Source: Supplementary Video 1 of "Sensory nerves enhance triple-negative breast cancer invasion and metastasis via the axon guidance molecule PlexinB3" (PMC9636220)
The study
The authors culture human triple-negative breast cancer cells with sensory neurons isolated from the dorsal root ganglia (DRG) of adult female mice, or with medium collected from such neurons, and test what the neurons do to the cancer cells.

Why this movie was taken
It is part of the basic 2D live-imaging comparison. The cancer cells are MDA-MB-231 ("231") expressing GFP (green), over a grey transmitted-light image; the DRG cells carry no fluorescent label. Three panels, left to right: 231 cells alone ("231 only"), 231 cells in DRG-conditioned medium mixed 1:1 with fresh medium ("231 + CM"), and 231 cells cultured directly with DRG neurons ("231 + DRG"). All are on glass coated with poly-D-lysine and laminin. For the co-culture, 10,000 cancer cells were added to 10,000 DRG cells seeded 72 h earlier; imaging began 24 h later. One frame every 10 min; the printed clock runs from 0 to 16 h. Scale bar 100 µm.

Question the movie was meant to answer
Does the behaviour of the cancer cells differ between the three culture conditions, and if so, how?

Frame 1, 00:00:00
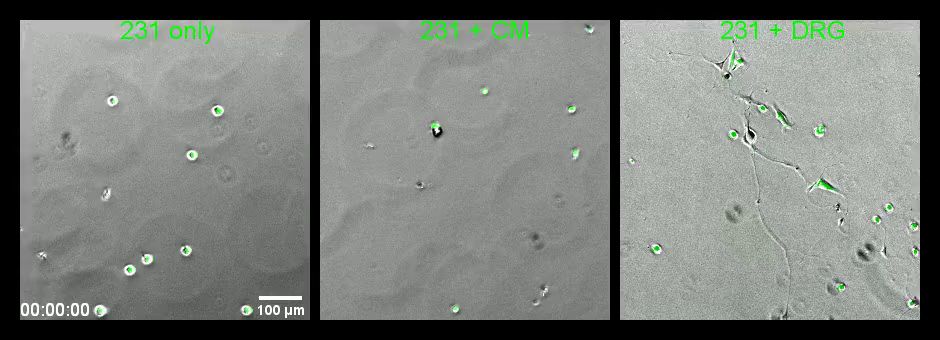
MDA-MB-231 cells are mesenchymal-like breast cancer cells that normally crawl by pushing out actin-driven protrusions, gripping matrix such as laminin through integrins, and pulling the rear forward. Sensory neurons from the DRG extend long neurites and can act on neighbours through secreted factors or by direct contact, offering adhesive membrane and a physical track. The three cultures separate these routes: coated glass alone, soluble neuronal products, or living neurons, which bring both contact and continuous secretion.

At the start, the cancer cells alone are poorly spread: their GFP-filled bodies are compact and round, with strongly refractile edges and no clear protrusions, although laminin is available. Most cells in conditioned medium are also small and compact. In the co-culture, a neuron has already laid down long neurites, and it is not alone: small unlabelled bodies with thin processes of their own lie above it and beyond its shorter neurite. They are probably ganglion glia or fibroblasts, so they could act on the cancer cells too. Several GFP-positive cells among these processes are elongated or polarized, including a spread, tapered one at the end of the shorter neurite. Other cancer cells in the same dish, mostly away from the neuron, remain round, so the early difference looks local, probably favouring contact or short-range signals. One frame cannot show whether any cells are migrating.

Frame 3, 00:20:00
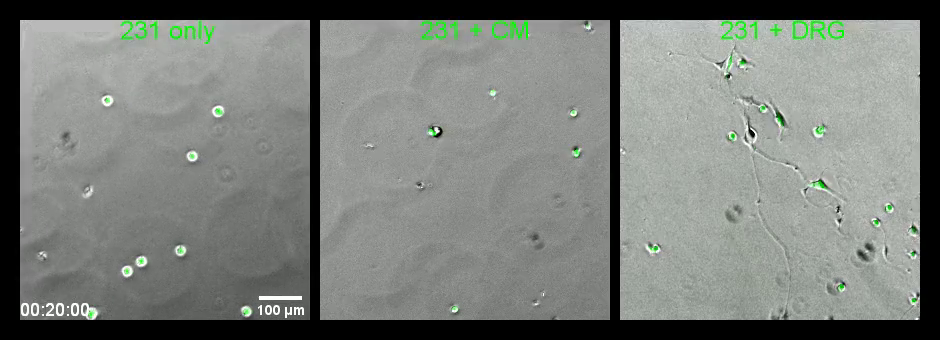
Attachment and polarity now distinguish the cultures more than displacement does. The cells alone stay round with no lasting protrusions. Several shift by roughly 10-20 µm while keeping that shape, but an unlabelled particle nearby travels farther in the same direction and other cells barely move, so this is probably passive drift of loosely attached cells rather than crawling. In conditioned medium the cells also remain compact. One shifts by about 20 µm and another swings around the refractile body it touches, neither developing a clear leading edge, so soluble neuronal products have not visibly triggered spreading.

In the co-culture, the tapered cell at the neurite branch advances its GFP-filled body about 10-15 µm toward the branch while staying stretched between thin extensions. The spindle cell beside the neuron also reshapes, its lower end lengthening. These changes suggest traction-based movement, probably through actomyosin pulling against adhesions to neurite or laminin. The neuron's long neurite holds its course, while most round cells away from it stay round.

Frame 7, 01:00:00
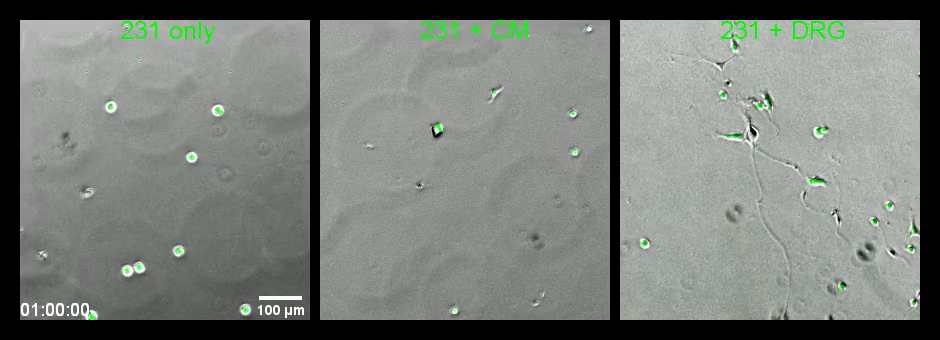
Contact with the neuron now coincides with active shape change and fast movement. A previously round cancer cell beside the neuronal cell body spreads within about 20 minutes into a spindle, one end at the soma and the other reaching away, suggesting it has gained enough adhesion to polarize. The tapered cell on the neurite branch shortens and rounds partly by 00:40, then stretches out again, as expected if actomyosin contraction alternates with protrusion. Higher up, two neighbouring cells part: one moves about 70 µm toward the neuron body, the other about 45 µm the opposite way. Movement in both directions argues against drift and gives no sign of simple attraction to the soma.

In conditioned medium, one compact cell elongates and puts out thin processes, so contact is not strictly required; whether neuronal factors caused this is unclear. The cells alone remain round. Two come together within 10 minutes and then stay paired, probably by drift and sticking.

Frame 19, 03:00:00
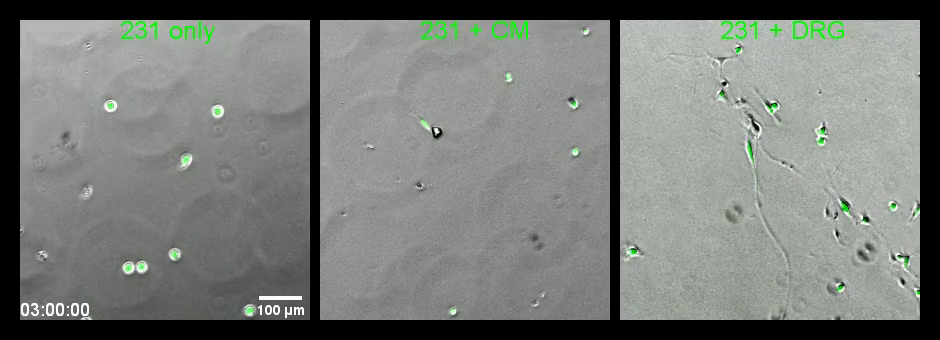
The neuron now seems to act as an adhesive guide. The spindle cell beside its soma swings its leading end onto the long neurite by about 02:20, then lines its whole body up along it by 02:40. Because the soma and neurite shift only slightly, the cancer cell is doing most of the moving, probably by gripping the neurite or laminin along it.

The tapered cell crawls about 85 µm away from the soma and appears to load the neuron as it goes. The shorter neurite, curved at the start, is pulled straight between soma and cancer cell by 01:40. Between 01:50 and 02:00 the connection parts: the neurite falls back into a slack, shorter stub while the cell makes its fastest advance, about 35-40 µm in 20 minutes. This looks like traction building tension that one adhesion could no longer hold. The pair above the soma separates, then regains contact, so encounters are transient.

In conditioned medium, the cell by the refractile body stretches into a spindle, while the earlier elongated one withdraws its processes by 01:40, although it still shifts nearly 50 µm from 01:00, so polarity there is possible but not yet stable. Among cells alone, one bulges asymmetrically only at 03:00, a bleb or perhaps early protrusion; the others stay round.

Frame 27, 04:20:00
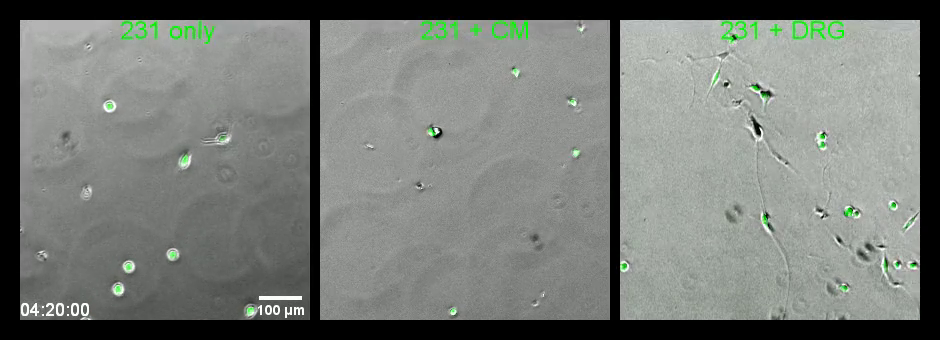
The neurite is now carrying sustained, directed migration. The cancer cell that had aligned beside the soma travels about 160 µm outward along it, with a burst of roughly 60 µm by 03:30, then steadier progress of some 15-25 µm per 10 minutes while its body shortens. The neurite keeps its course, so the cell probably advances by cycles of adhesion and actomyosin contraction along that track. The former tapered cell, however, has rounded by 03:30 and stays compact, so motility near the neuron is intermittent. Higher up, another cell elongates into a spindle against a process of a small, unlabelled multipolar cell, so the neuron may not be the only surface the cancer cells use.

In conditioned medium, the spindle cell rounds up about 60 µm from where it ends, then returns to the refractile body by 03:50, losing its polarity again.

Among cells alone, the bulging cell stays elongated, favouring early polarization over a transient bleb. Another sheds its round shape, moves about 65 µm, and by 04:10 bears long, thin processes, either protrusions or retraction fibres behind a crawling body. Both spreading and locomotion can therefore begin without neuronal input. The round pair separates, confirming only loose attachment.

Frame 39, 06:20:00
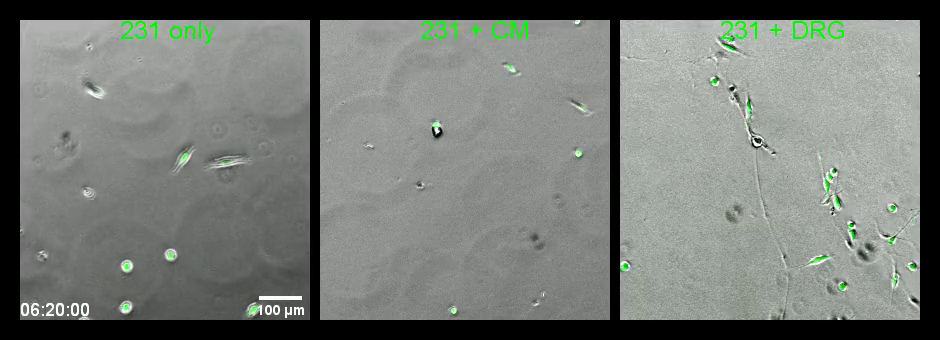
The guided cancer cell now shows that the neurite is a preferred track, not a trap. It stretches across the bend by 05:20, contracts to a compact body there at 05:30, then spreads again and steps off by 06:00, its front reaching onto the coated glass while a thin tail still links it to the neurite. Integrin grip on laminin could support this switch. Another cancer cell reaches the soma by 05:40, then backs away and elongates along the process above it. Farther out, two round clusters sprout processes and polarize, and one cell crosses to the neighbouring cluster. The fine processes they touch belong to small unlabelled bodies that themselves shift position, so these are probably glia-like ganglion cells rather than branches of the neuron.

The neuron is changing too: its soma rounds and shifts about 30 µm while its short process, already slack since it parted from a cancer cell, shortens further, perhaps because adhesion fails.

Among cells alone, a third spreads from 05:20 and begins to move. Of the two already polarized, one becomes a spindle almost in place and the other travels about 55 µm while flattening; the rest stay round. In conditioned medium, one cell becomes a clear spindle. Neuronal culture therefore differs less in whether cells can spread or crawl than in how many do.

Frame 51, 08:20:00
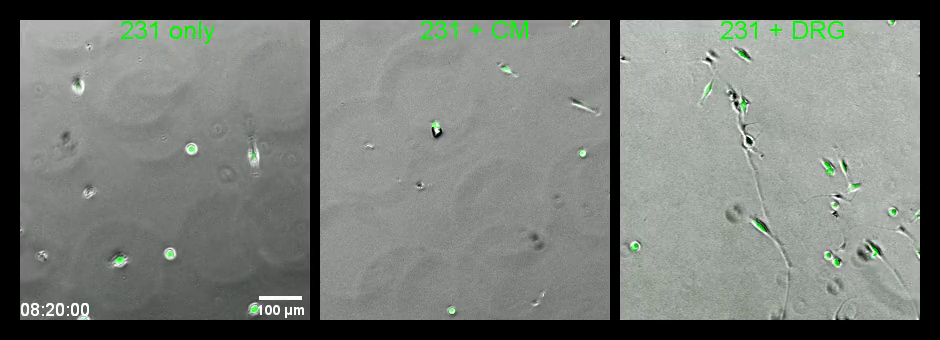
The ganglion culture now shows that it contains dividing non-neuronal cells. An unlabelled multipolar cell above the neuron rounds up from 07:20, splits in two at 07:50, and by 08:20 its daughters are separating. A second unlabelled cell nearer the soma rounds over the same hour and probably divides as well. Sensory neurons do not divide, so these are glia or fibroblasts; satellite glia from adult mouse DRG proliferate and become spindle-shaped in culture (PMC10751239). A round cancer cell beside the first one becomes a spindle by 08:00, while its neighbour is dividing.

The neurite recaptures the guided cancer cell, and travel along it proves reversible. The cell's tail had never clearly let go; by 07:10 its rounded body is back on the neurite, and from 07:20 it crawls about 90 µm toward the soma by 08:20. Polarity has flipped, which argues against steady attraction or repulsion by the soma. Farther out, clustered cells round briefly around 07:20, then re-elongate and separate.

Among cells alone, one spindle rounds up by 07:40 and stays round, with no division seen. Another advances about 65 µm, trailing a long tail that it retracts before repolarizing, so laminin alone supports migration. Another cell begins spreading from 07:40. In conditioned medium, cells reshape slightly but barely travel.

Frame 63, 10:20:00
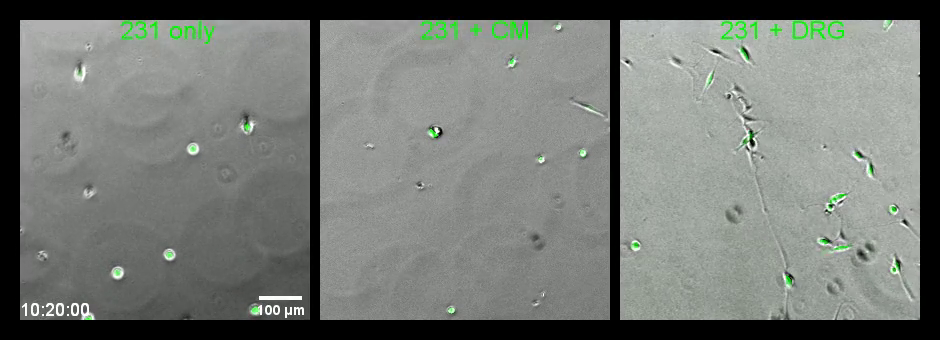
The guided cancer cell reverses yet again, so the neurite supports travel both ways without fixing direction. It barely moves until 09:00, then shoots about 70 µm away from the soma within 20 minutes, shortening as it goes. This fits stored tension released at the rear. It then continues outward beside and along the neurite. Another cancer cell moves about 50 µm toward the soma by 08:40 and stays there, so encounters can also end in retention. The daughters of the unlabelled dividing cell flatten into thin spindles by 09:00, restoring a glia-like layer above the neuron. Farther out, clustered cancer cells keep reshaping and rearranging along the processes of other unlabelled cells, and one moves about 60 µm.

In conditioned medium, a round cell enters at 08:30 and travels roughly 180 µm without visible protrusions while its neighbours stay put. Drift of a loosely attached cell is likely, but the still neighbours and steady heading leave rounded, bleb-driven crawling possible, so displacement alone is hard to read here. A spindle also rounds up.

Among cells alone, one spindle rounds by 09:40 without dividing. Another lengthens, advances about 70 µm and contracts, confirming that laminin supports crawling, though few cells sustain it.

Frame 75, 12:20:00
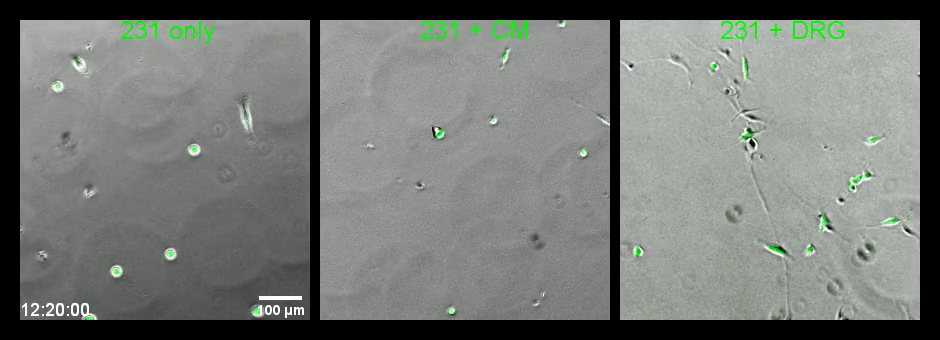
The guided cancer cell reverses for a third time, but now stops on the neurite. It moves about 75 µm back toward the soma, then spreads several protrusions at 11:40 and settles obliquely across the neurite, probably because grip on laminin competes with the track. The cell at the soma stays there.

Away from the neuron, cancer cells exchange partners among the small unlabelled cells. One cell leaves its pair, rounds up and joins the upper cluster, which had extended a long process toward it; the cluster shifts roughly 75 µm, leaving unlabelled bodies strung out behind. Below, two cells bunch together, then one stretches onto an unlabelled cell as its fine processes rearrange, leaving its partner rounded. Farther out, a long-round cell touching an unlabelled bipolar cell becomes a spindle by 12:00. Cancer cells thus also polarize on glia-like cells, so the neurite is not the only living surface that can do this.

Among cells alone, one contracted cell re-extends to about 90 µm, while a round newcomer glides without protrusions, probably drifting. The round cell in conditioned medium also keeps going, by drift or rounded crawling. In conditioned medium, one spindle shifts out of view and another elongates almost in place.

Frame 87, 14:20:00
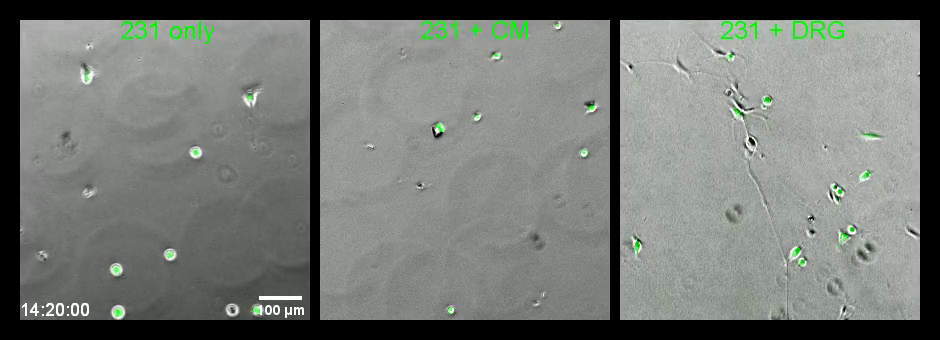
The cancer cells in co-culture keep exchanging partners, so contact supports repeated adhesion and release. The cell retained at the soma has left by 12:30, jumping onto a process of an unlabelled star-shaped cell just above, so that stop was temporary; it lingers there, then detaches as a round cell by 14:20. A spindle higher up moves about 100 µm toward the soma, mostly by 13:00, and ends among the same unlabelled cells. The guided cell stays stretched across the neurite until 13:30, then shortens and ends up against a compact neighbour beside the neurite, probably because actomyosin contraction overcomes its adhesion. Farther out, two spindles converge, round up together by 14:00, then one re-spreads. The two small cells in the upper cluster were already side by side at 12:20, so they reveal no division: the spindle that lay against them has simply moved off.

Among cells alone, the long spindle contracts by 13:40 and a round cell joins another polarized one; most others barely move. In conditioned medium, a spindle rounds by 13:00, and a compact cell enters view by 14:00, perhaps the one that left earlier.

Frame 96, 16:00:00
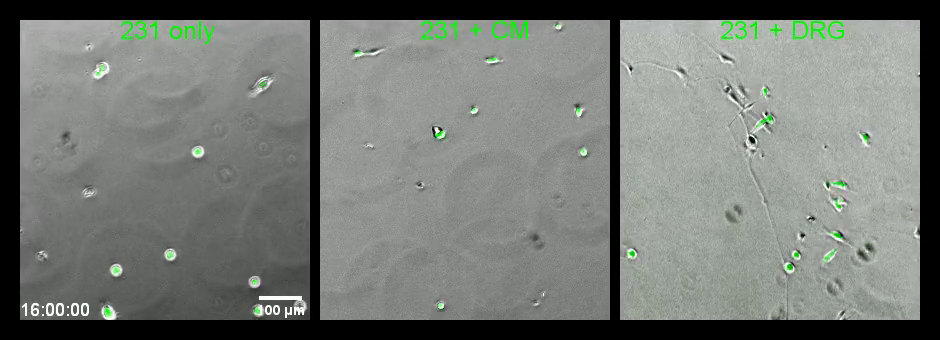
The co-culture ends with cancer cells still cycling through contact, stretching and rounding. The round cell that left the unlabelled cell's process is back against its spindle neighbour by 14:50, so that detachment was temporary; both end close together above the soma. Another cell elongates beside an unlabelled cell higher up and travels about 110 µm toward them, re-shortening on arrival. The guided cell rounds by 14:40 and stays compact on the neurite, while its course barely changes: the track persists, but the cell has probably lost traction. Farther out, a spindle joins the cluster after 15:20 and a round cell re-spreads by 16:00. At the far edge, a spindle rounds by 15:40 without dividing.

In conditioned medium, a cell appearing at 14:50 elongates to roughly 70 µm. Among cells alone, one spindle rounds and re-elongates, advancing about 40 µm; most stay round.

Across these fields, cells cultured with DRG move more often and farther: about 23% of their 10-minute steps exceed 10 µm, against 7% for cells alone and 9% in conditioned medium, and they are elongated more often. Local contact is a likely reason, but these contacts include dividing, glia-like cells as well as the neuron, and short-range signals could also contribute.

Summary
MDA-MB-231 cells crawl by protruding, gripping a substrate and contracting, and here living ganglion cells offer surfaces besides laminin. At 00:00 the cancer cells alone and most in conditioned medium are round, while several in the co-culture are already polarized. By 01:00 a round cell next to the soma has become a spindle; by 02:40 it has aligned on the long neurite, and it travels about 160 µm outward by 04:20. It steps partly onto glass by 06:00, returns by 07:10, and reverses repeatedly until 12:20, before rounding on the neurite by 14:40. Other co-cultured cells join and leave clusters, stretch and round throughout, many of them against small unlabelled cells. At least one unlabelled cell divides at 07:50, so the culture contains glia or fibroblasts as well as a neuron.

Among cells alone, a few polarize from about 03:00, and one crawls about 65 µm by 04:20, 55 µm more by 06:20 and another 65 µm by 08:20, so laminin suffices for some migration. In conditioned medium, spindles form intermittently and usually travel little, though one changeable cell shifts about 85 µm by 04:20. The largest displacement there belongs to a round cell that may have drifted.

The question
Yes in these fields, with limits. Cancer cells cultured with DRG neurons polarize earlier and move more. Their median shift per 10 minutes is about 4.6 µm, against 1.5 µm alone and 2.3 µm in conditioned medium; 23% of their steps exceed 10 µm, against 7% and 9%. Their GFP-filled bodies are elongated in nearly half of observations, against about one in eight alone and one in six in conditioned medium (leaving out the cell hidden by the refractile body). The frames at 00:00 and 03:00 show the early difference in shape; 03:00 to 06:20 show travel along the neurite, and 12:20 to 16:00 show continuing rearrangement. Conditioned medium gives at most a small gain, which favours contact or short-range signals. However, each condition is one field with few cells, the cancer cells had 24 h before imaging, and some round cells drift. The movie cannot say whether neuron or glia matters more, nor by what mechanism.

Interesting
First, the neurite guides cancer cells without setting direction: one cell reversed several times along it. This suggests contact guidance rather than attraction to the soma. I am fairly confident of the reversals, less of the mechanism. Tracking many cells on labelled neurites, with inert laminin lines as a control and integrin or L1CAM blockade, would test it.

Second, non-neuronal ganglion cells may share the effect. One divides at 07:50, and cancer cells repeatedly polarize on such cells; by 12:30 one leaves the soma for a process of one. Satellite glia from adult mouse DRG do proliferate in culture (PMC10751239), and Schwann cells are reported to make cancer cells protrude and leave clusters on contact, although other work favours soluble signals (PMC7163446). I am confident of the division, not of the cells' identity or effect. Glial markers, and cultures of purified neurons or glia alone, would separate them.

Third, cancer cells may pull on the neuron. A curved neurite was drawn straight by 01:40, then fell slack at 02:00 as the attached cell jumped away; by 06:20 the soma had shifted about 30 µm and that process had shortened. Cancer-cell traction fits the first event well, but intrinsic remodelling or failing health could explain the later ones. Neuron-only cultures, traction force microscopy and myosin inhibition would test this.

